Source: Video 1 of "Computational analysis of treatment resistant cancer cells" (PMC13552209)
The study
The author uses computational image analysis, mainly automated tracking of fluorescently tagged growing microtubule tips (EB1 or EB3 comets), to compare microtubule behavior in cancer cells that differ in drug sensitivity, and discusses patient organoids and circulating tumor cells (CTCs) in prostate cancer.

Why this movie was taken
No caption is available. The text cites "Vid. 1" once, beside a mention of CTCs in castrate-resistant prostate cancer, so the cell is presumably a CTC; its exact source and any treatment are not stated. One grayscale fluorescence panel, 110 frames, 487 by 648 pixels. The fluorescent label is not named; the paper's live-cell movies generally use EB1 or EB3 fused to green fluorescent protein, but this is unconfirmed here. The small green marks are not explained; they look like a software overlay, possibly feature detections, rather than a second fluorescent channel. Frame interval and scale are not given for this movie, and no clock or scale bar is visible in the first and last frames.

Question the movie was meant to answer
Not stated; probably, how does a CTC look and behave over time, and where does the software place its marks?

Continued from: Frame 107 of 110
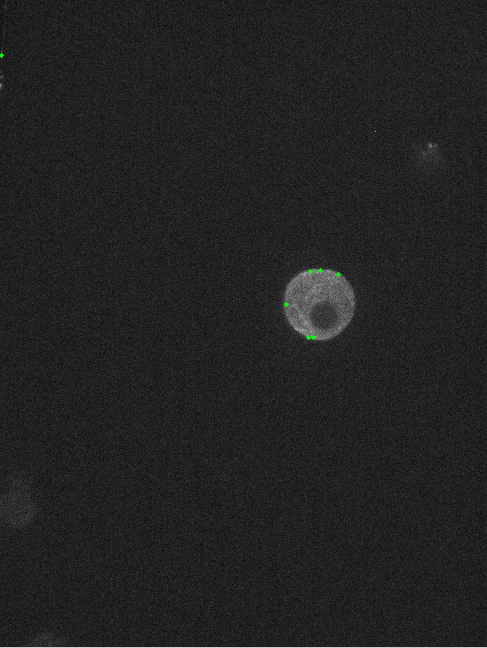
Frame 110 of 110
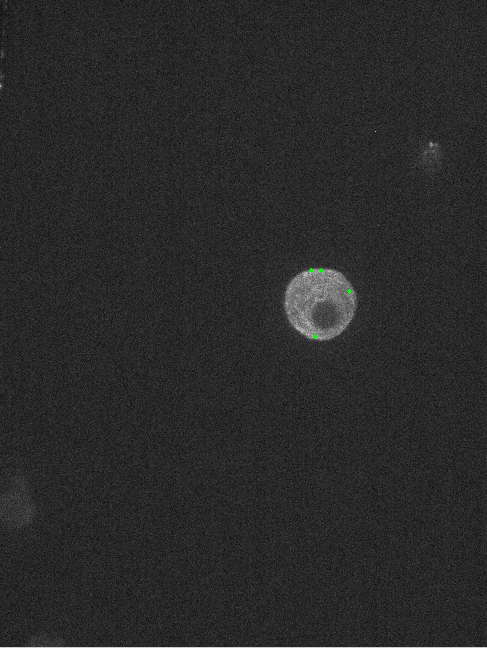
The cell ends the movie as it began: rounded, detached-looking and without a protrusion. It drifts by about two percent of its diameter with its dark region off-centre, so crawling was never shown. The slight dent opposite that region is still present, as deep as at the start, and the cell's slow turning has brought dark region and dent back almost to where they began.

The concentric streaks above the dark region look softer in brighter, grainier cytoplasm, but the background lightens too and their contrast relative to the cell is unchanged, so microtubule loss is not shown.

Of the two marks on the cortex nearest the dark region, one holds essentially in place and the other is lost, so they give no growth path here. A site on the opposite cortex loses its mark for one frame although a bright spot remains there, so it was probably missed. A new mark inside the rim appears only in the last frame. Plus-end growth therefore remains plausible at the few sites that travelled, but unproven.

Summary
The cell, presumably a circulating tumor cell, behaves as if unattached. Without adhesions, cortical tension and internal pressure keep a cell round, and its microtubules must curve beneath the cortex. From frame 1 to 110 it sends out no lamella or bleb. It drifts a little under a third of its diameter, probably passively, and slowly rocks: its dark region, streaks and outline turn together by 15 to 18 degrees (frames 1 to 57) and then turn back.

A shallow dent opposite the dark region, about two percent of the diameter deep, is present from start to end and turns with the cell.

Curved streaks around the dark region, probably microtubules, keep their pattern and relative contrast throughout. Their apparent fading, and the dimming at frame 87, affect the whole field and come from exposure or display scaling. Within this stable array a few spots travel. One moves beneath the cortex past the dark region for more than two fifths of the cell's diameter (frames 45 to 88), another later takes the same route (frames 94 to 110), and a third moves outward to the rim (by frame 104). If the label is EB1 or EB3, these could be growing plus ends. Elapsed time is unknown.

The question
The movie answers the probable question partly. It shows clearly that this cell stays round, does not crawl and turns slightly, with little change of shape (frames 1, 31, 57 and 110).

The software marks lie mostly at the rim (frame 1), with some in the cytoplasm (frames 55 and 87). They also fall on the neighbour's puncta, on a fixed spot at the border of the field in most frames and, at frame 87, on empty background, so they are not specific to growing tips. Many sites stay marked from frame to frame while a few move. Fewer are marked when the whole image is displayed lighter, so the count does not report polymerization. Without a confirmed label, frame interval, scale or stated treatment, the movie gives no growth rate in real units and no evidence about drug response.

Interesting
1. A spot with brighter label trailing behind it follows a curved path beneath the cortex at about one percent of the cell's diameter per frame, and a second repeats the route. This could be plus ends, or cargo, guided by one bent microtubule or bundle. I am fairly sure of the movement and unsure of its cause. Timed imaging of EB with tubulin, before and after a taxane, would separate them.

2. Most of the label pattern hardly changes over the movie. In two of the paper's other movies with the same kind of marks, the fine label pattern is almost wholly rearranged within about ten frames. This cell may have an unusually stable array or a label that also decorates microtubule sides, or the frames may simply be closer together. A known frame interval would settle much of this.

3. The dark region, about two fifths of the cell's diameter, keeps its distance from the centre and turns with the streaks and the cortical dent, so it is probably mechanically held within the cell. It could be a nucleus caged by microtubules or a large vacuole. A DNA dye and microtubule depolymerization would test identity and anchoring. Detached tumor cells often push out microtubule-based microtentacles when microtubules overcome cortical contraction (PMC4467435); none is visible here, which would fit a strong cortex.

